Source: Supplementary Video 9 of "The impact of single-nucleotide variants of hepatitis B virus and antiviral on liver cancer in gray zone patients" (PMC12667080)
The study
The authors follow patients with chronic hepatitis B and test, in cultured cells, how hepatitis B virus (HBV) and single-nucleotide variants in its pre-S/S region affect mitochondria, metabolism and calcium.

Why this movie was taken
It is one of nine live-cell movies comparing Huh7 human liver cancer cells transfected with an empty vector, wild-type HBV or HBV mutants. Here the cells should carry the genotype B clone D347 with the A273G variant. Mitochondria are labelled with MitoTracker Red (red); no other marker is shown. Single panel, fluorescence confocal microscopy. The printed clock runs from 0 to 950 s, with about 20 distinct images (so roughly 50 s apart); the legend of Video 1 instead gives 50 frames at 2-min steps. Scale bar 10 µm.

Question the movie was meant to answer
What shape are the mitochondria in these cells, how are they distributed, and how do they move or change over time?

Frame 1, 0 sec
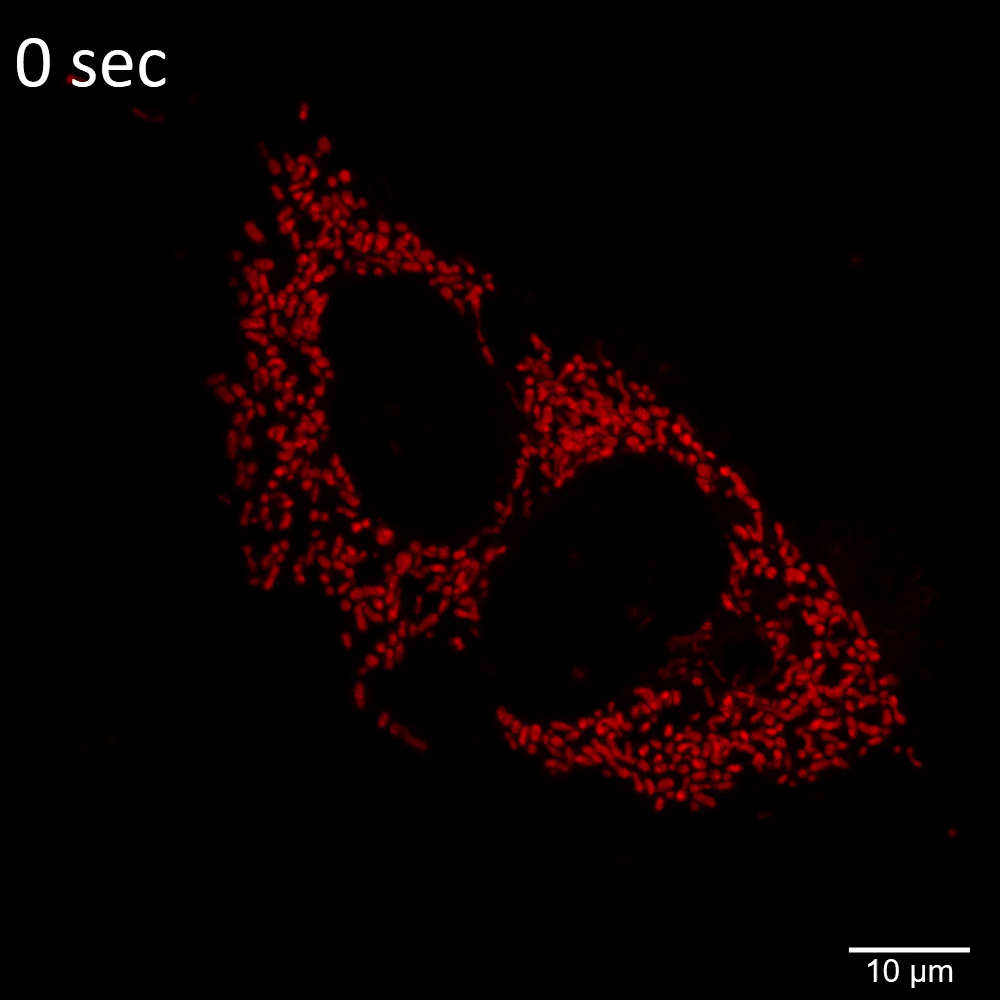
Two large oval nuclei, each excluding MitoTracker, sit side by side in what are either two touching Huh7 cells or one binucleate cell; without a membrane marker I cannot tell. Mitochondria pack the surrounding cytoplasm, where they make ATP, buffer calcium and feed lipid and amino acid metabolism. Their shape normally reflects a balance between fusion, driven by mitofusins and OPA1, and fission by Drp1, while microtubule motors and ER contacts position them. In earlier work on Huh7 cells, wild-type HBV, notably through its HBx protein, promoted Drp1-dependent fission and mitophagy [PMC3855539], though HBx of genotype B, the genotype used here, left mitochondria nearly tubular [PMC11092329]. This experiment asks how the population looks and behaves in cells that should carry the A273G pre-S/S variant.

At the start the balance already lies toward fission: some 300 separate short rods and dots, mostly about 0.7–1.7 µm long, replace a connected network. Thin tubules are few, lying in the narrow cytoplasm beside and between the nuclei and, dimmer, around a small dye-free area beside the second nucleus. The organelles take up the dye well, so most probably kept membrane potential at loading, and few are swollen into spheres or rings, which argues against wholesale depolarisation. Fragmentation could come from the virus, but transfection, dye or light stress could also cause it, and one cell or pair alone cannot decide.

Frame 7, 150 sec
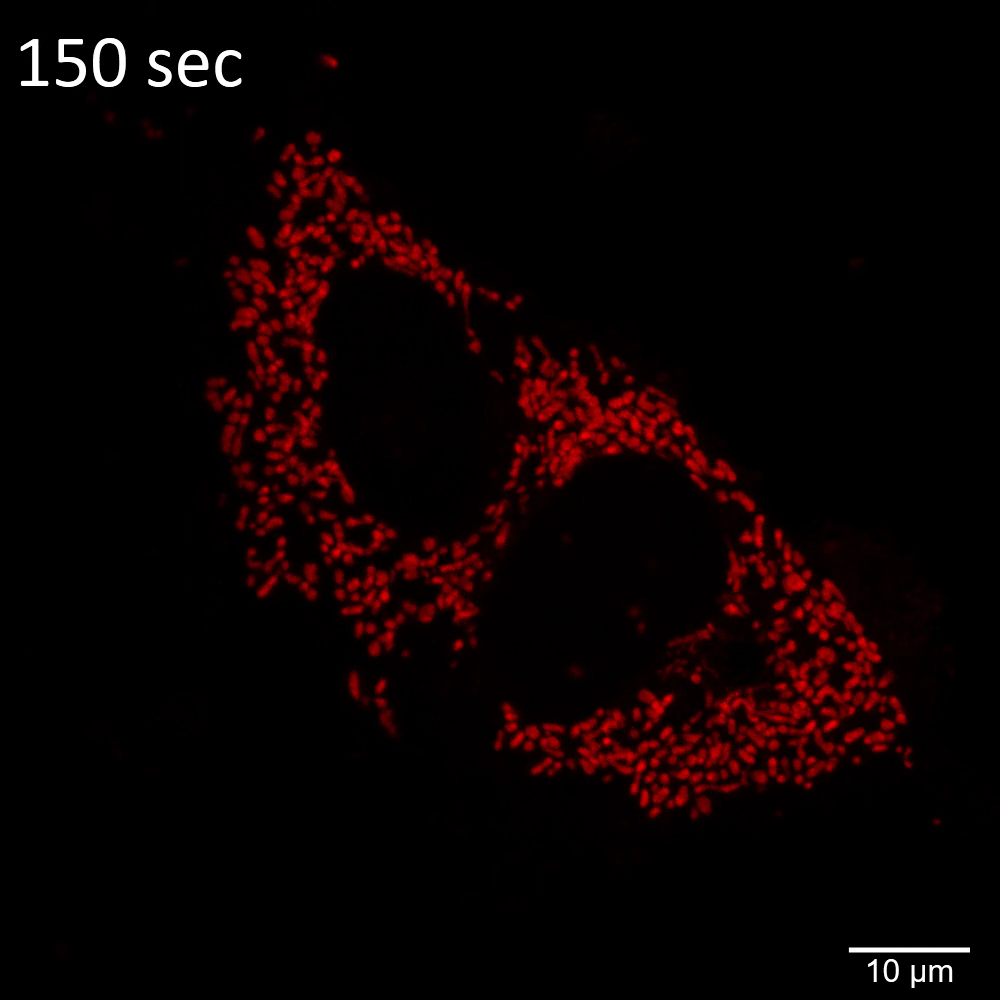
The mitochondria stay fragmented and keep their places around the two nuclei over these 150 s, while individual organelles shuffle locally. Neighbouring rods change angle and spacing by about a micrometre or less, as expected of organelles held by cytoskeletal and ER contacts in crowded cytoplasm. Dye signal shows no clear loss, so nothing suggests collapsing membrane potential, although some MitoTracker dyes stay bound afterwards.

Longer moves occur where the cytoplasm is sparse. A lone mitochondrion beyond the tapered cell end steps outward in each image, about 4–5 µm in all, probably carried along microtubules by kinesin. Two small dots enter the gap between the perinuclear clusters by 50 s and remain there. Beside them, a thin tubule appears separated from its cluster by 50 s, but a fine thread with a bulbous tip links that site by 150 s. This could be fission followed by refusion or motor-driven pulling, but movement through the focal plane would look the same.

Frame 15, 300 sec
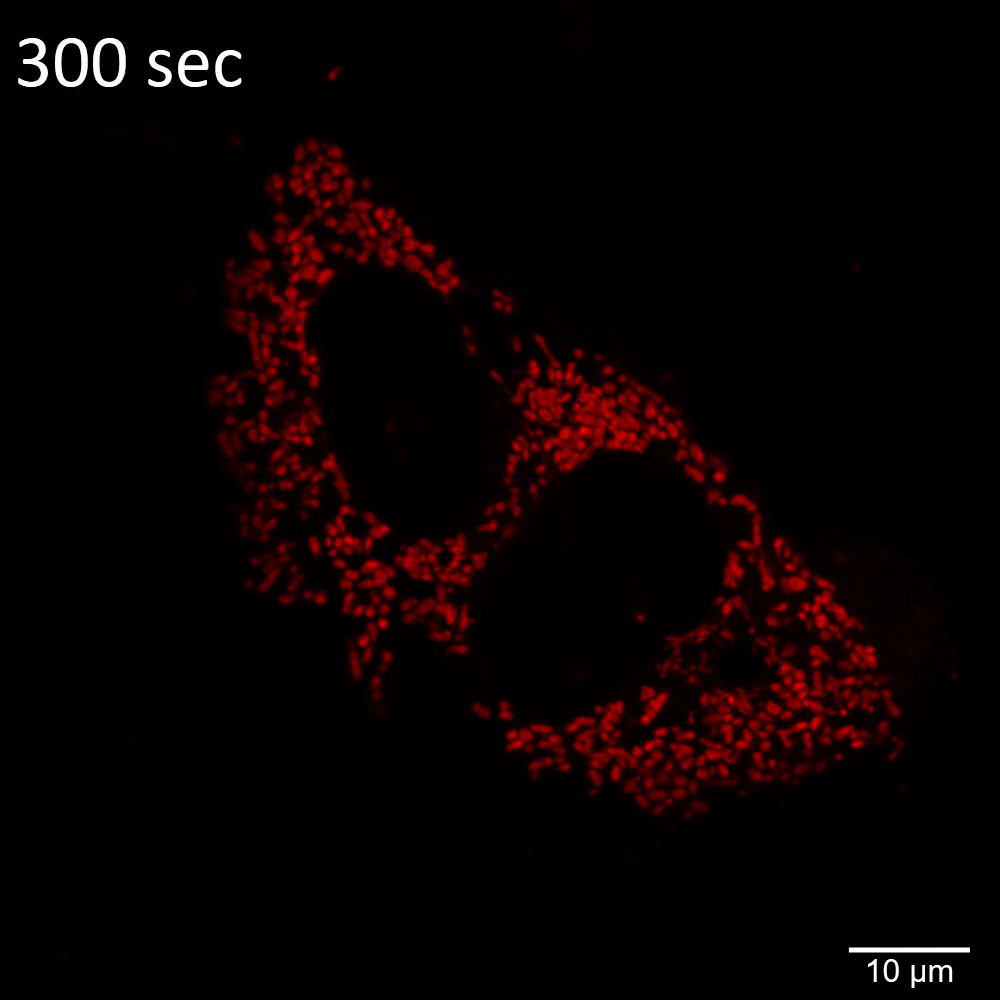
The mitochondria remain short and separate, with no visible drift toward either a fused network or swollen spheres. The thin thread between the two perinuclear clusters fades from view: its neck is barely visible by 200 s, its former tip is an isolated rod at 250 s, and two faint dots occupy that site at 300 s. Drp1-driven scission of a stretched tubule would fit, but so would a neck slipping out of the optical section, which is likely for the faint dots because the whole image blurs at 300 s.

The lone mitochondrion beyond the tapered cell end advances about 1 µm, then returns roughly 2 µm toward the cell by 300 s. Kinesin and dynein on the same cargo could cause this reversal, as could slackening of a thin process. Beyond the opposite end, below the second nucleus, a faint isolated dot comes about 4 µm closer to the cell, perhaps drawn in with a retracting process.

Mitochondria dim and blur at 300 s almost everywhere, most along the margin beside the first nucleus and least in the packed cluster between the nuclei. A loss of focus that catches the thin cell edges first explains this better than depolarisation, though a local loss of potential cannot be excluded.

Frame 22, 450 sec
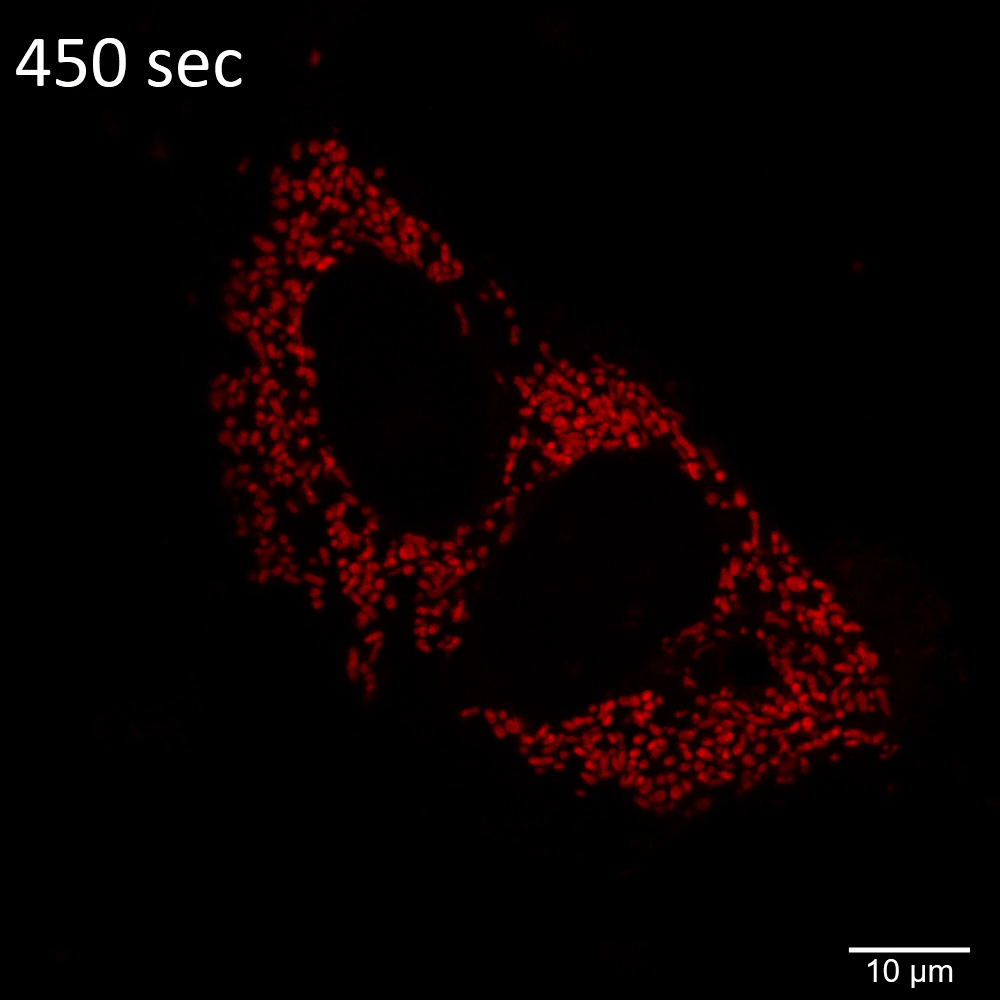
The mitochondria hold their fragmented state and perinuclear distribution through this interval: they remain short rods and ovals, with no lasting network and no widespread swelling. Ongoing motion therefore mostly rearranges separate organelles within the cytoplasm.

Along the first nucleus, where two dots lay at 300 s, a faint broken thread reaches back toward the upper cluster at 400 s, and an unbroken rod about 2.7 µm long lies there by 450 s. Dots, thread and rod in turn suggest one thin tubule weaving through the optical section rather than repeated fission and fusion. On the nearby outer margin, a clump that already shows several lobes at 300 s spreads into a row by 400–450 s and falls into line with a rod that stood apart near the second cluster throughout. These are therefore several organelles spreading apart, not one mitochondrion dividing.

The lone mitochondrion beyond the tapered end reverses again, moving about 3 µm outward by 400 s, then about 1 µm back, consistent with bidirectional motor transport or movement of the process holding it. The blurred outer-margin organelles regain definition at 350 s, fade at 400 s and partly recover by 450 s, which favours focus changes over depolarisation there.

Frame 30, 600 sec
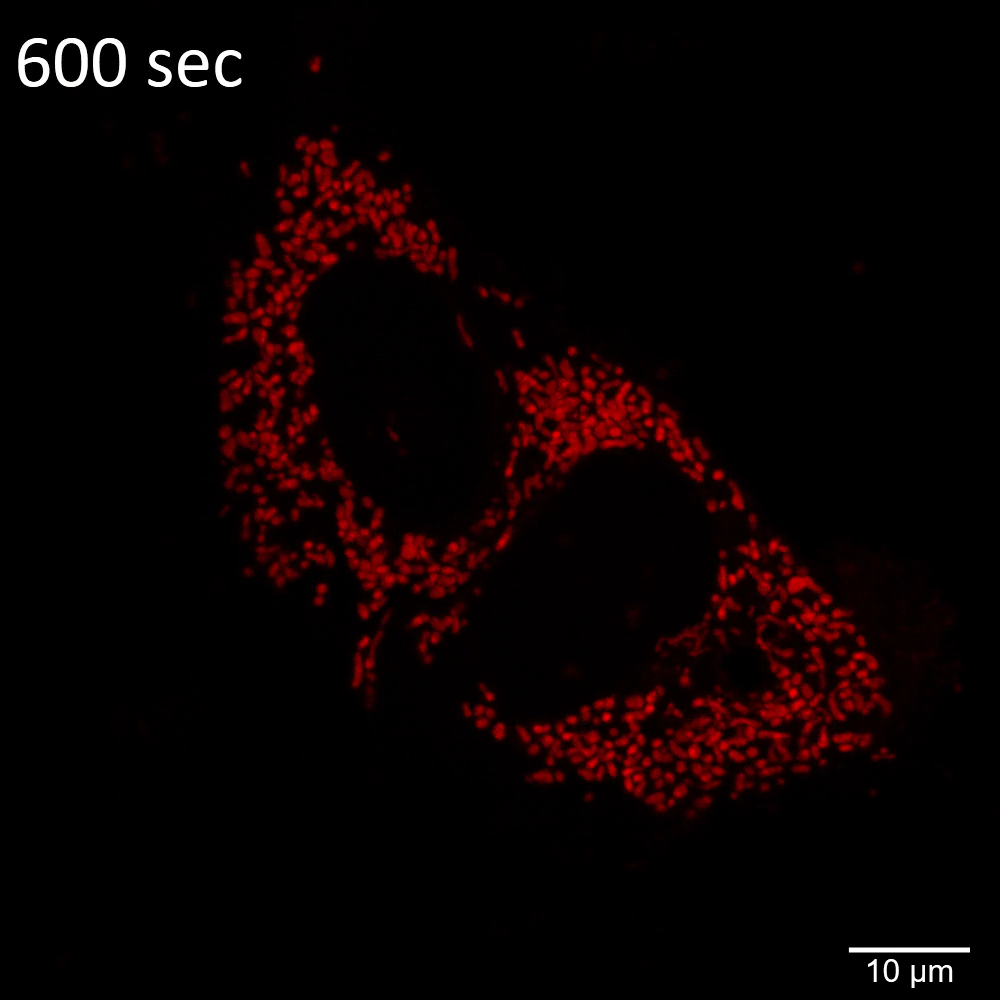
The mitochondria remain a fragmented population and keep rearranging without lasting fusion, swelling or clear loss of dye. The beads on the outer margin between the two perinuclear clusters move as independent organelles. By 550 s the upper ones have swung into a short line, leaving the lowest rod, which was separate before it joined the row, about 3 µm away, and they remain apart at 600 s. Motor pulling on separate microtubules or shifting of the cell edge could do this. Above them, the arm of mitochondria capping the first nucleus draws back about 1 µm toward the tapered end.

Faint specks return within the first nucleus's outline at 500 s, where weaker ones flickered at 0–100, 300 and 400 s, and one becomes a brighter short streak by 600 s. They probably belong to a mitochondrion above or below the nucleus, or in a fold of its envelope, that drifts in and out of the optical section. The rod at that nucleus's edge persists, and a neighbour near the second cluster becomes clearer, so depth changes still weaken any claim of fission or fusion here.

The lone mitochondrion beyond the tapered end shifts only about half a micrometre back toward the cell.

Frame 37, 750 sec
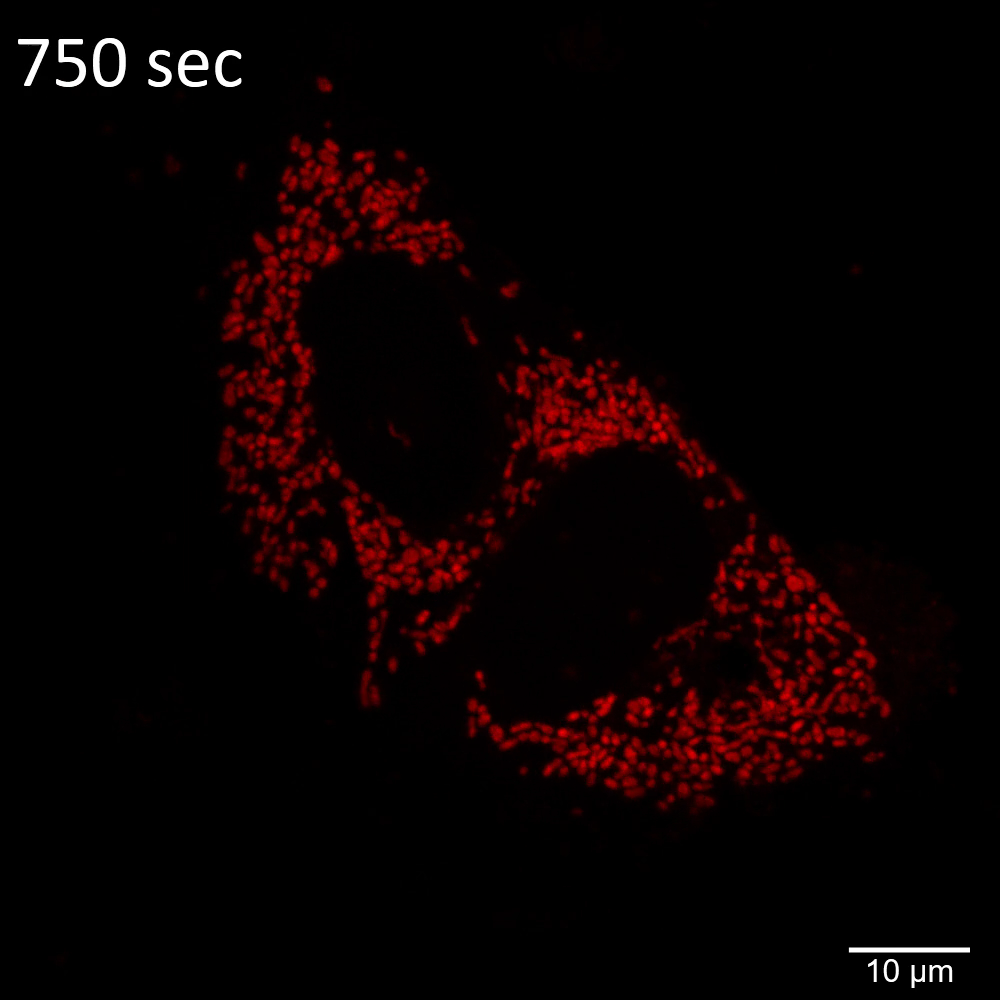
The fragmented mitochondria still show no shift toward fusion, swelling or dye loss, and the interval's clearest changes are in their grouping. On the outer margin between the two perinuclear clusters, the upper beads keep their loose line at 650 s, break formation by 700 s and gather into a compact clump by 750 s, about 4 µm from a separate organelle nearer the first nucleus's cap. Motors or a contracting cell edge could gather them, and crowding alone does not show fusion. The cap itself draws back a further 1 µm or so toward the tapered end.

The streak within the first nucleus's outline grows into a wavy thread about 2–2.5 µm long as a nearby speck lines up with it. Its persistence supports a real thin mitochondrion above, below or in a nuclear fold, but more of it entering the optical section would explain the lengthening without growth.

In the narrow strand extending below that nucleus, a long rod slides about 2 µm toward the tip and lies beside a second rod there. Above them, a thin tubule shortens from about 5 to 2–3 µm while beads line up along it; fission, reshuffling or partial loss of the tubule from the optical section would fit.

The lone mitochondrion beyond the tapered end continues its return, about 2 µm toward the cell.

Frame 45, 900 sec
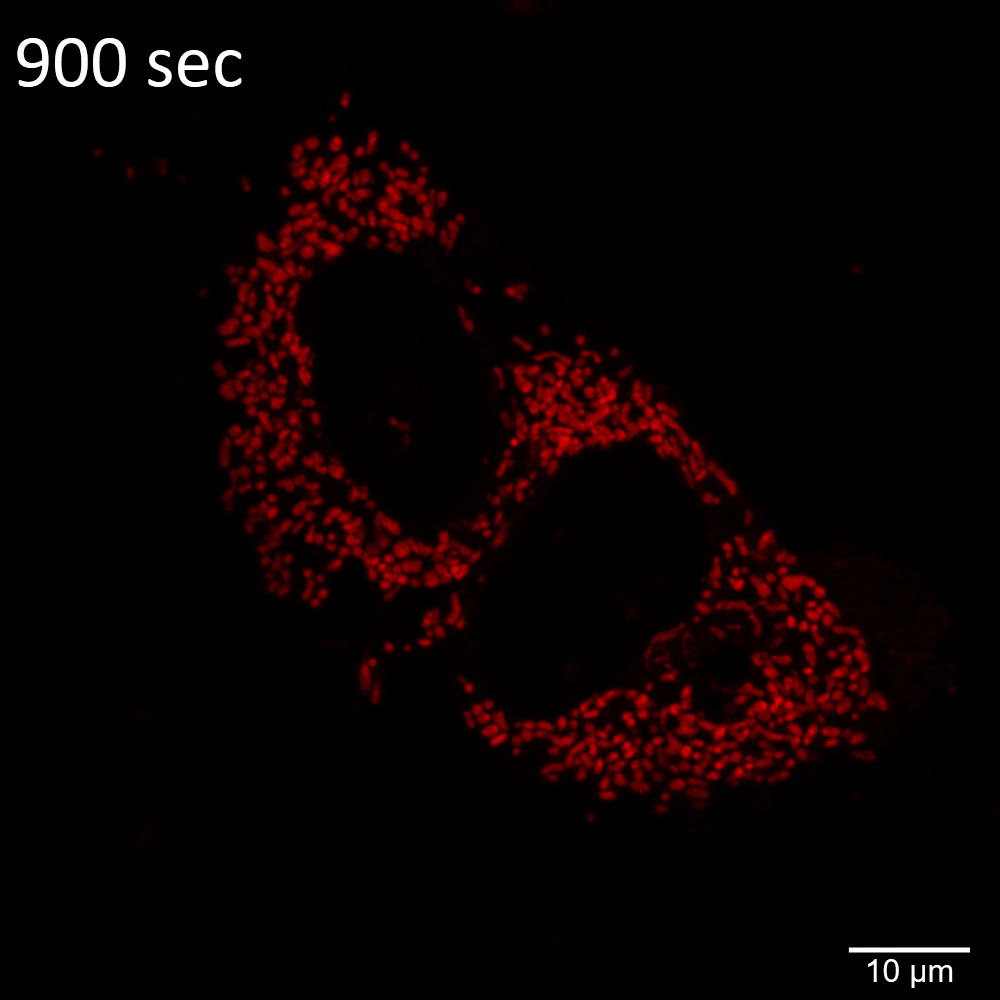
The first cell region loses mitochondria from its narrow lower strand. Its row of short pieces is still there at 800 s, thins by 850 s and is gone by 900 s, leaving the two parallel rods at the tip and a few dots leading sideways. Meanwhile, mitochondria fill the upper part of the nearby cleft beside the first nucleus, and the cap above that nucleus draws back about 2 µm toward the tapered end, emptying the edge it had covered. Dynein-driven retrieval, a retracting or shifting cell body, or the strand leaving the focal plane could explain this; losses at two places favour a shift of the cell body.

Beside the second nucleus, thin curved tubules become longer and clearer around the round, dye-free area. That area is darker than the nucleus, so it excludes even the faint dye haze, as a vacuole or lipid droplet would and a Golgi region probably would not; a second dark round area opens beside it. Not every mitochondrion is short, though a focus shift could reveal the tubules without new fusion.

The outer-margin clump opens into three lobes at 800 s, lines up at 850 s and regroups by 900 s, favouring separate, loosely grouped mitochondria over stable fusion. The lone mitochondrion beyond the tapered end moves about 2 µm, partly sideways and partly toward the cell. Most of the population stays fragmented without widespread swelling or dye loss.

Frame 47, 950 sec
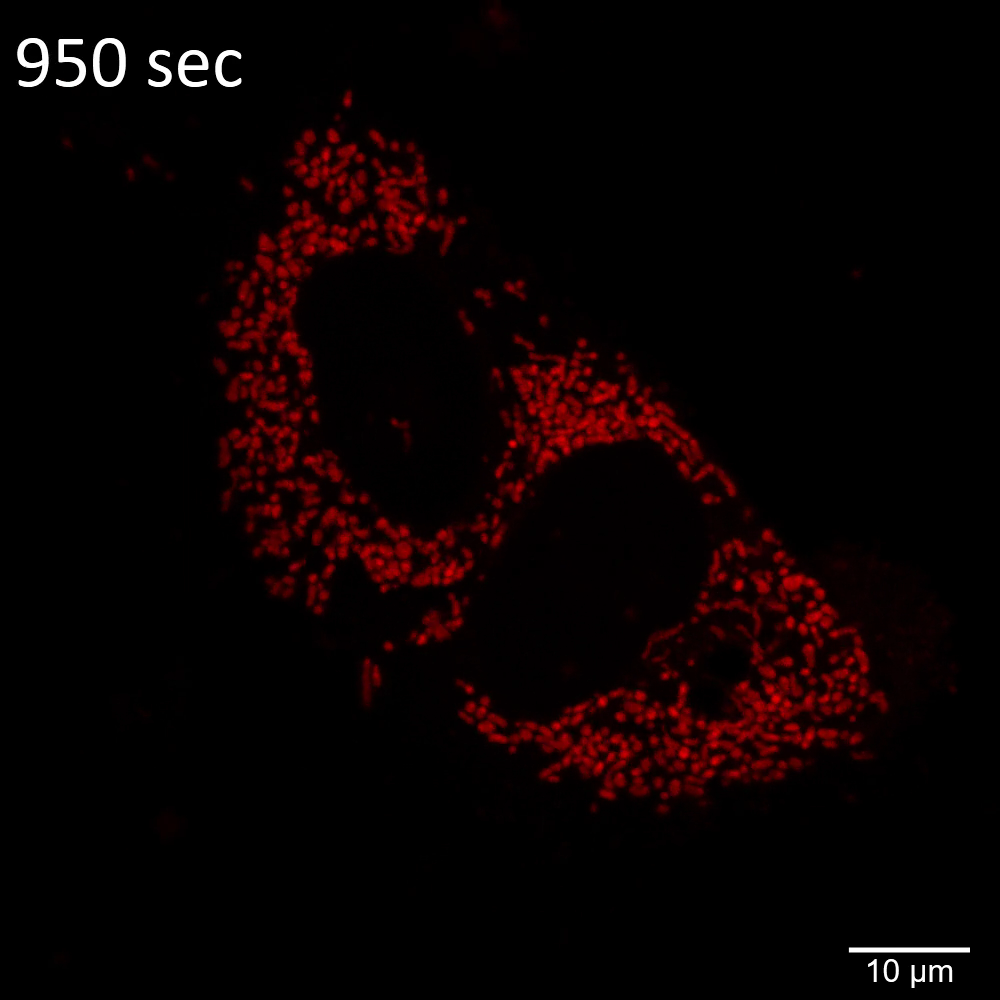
The mitochondria finish as a mostly fragmented population that moves constantly but shows no net fusion or swelling over 950 s. Dye signal ends only about a tenth lower than at the start, which bleaching and focus could explain. In the cap above the first nucleus, organelles close a small dye-free gap and crowd together, a few forming a hairpin-like group near the nucleus; motor-driven crowding explains this without fusion. On the outer margin, the clump opens into three lobes again as its neighbour moves about 1 µm closer, further evidence of loosely grouped organelles.

Beside the second nucleus, thin tubules still curve around the two dark, dye-free areas, but their loops open and bend into new shapes. Their persistence suggests that a minority of long mitochondria is real.

The mitochondrion beyond the tapered end barely moves, the two rods stay at the emptied strand's tip, and the thread within the first nucleus's outline persists. Turnover through balanced fission and fusion remains possible. This cell or pair alone cannot assign the fragmentation to A273G.

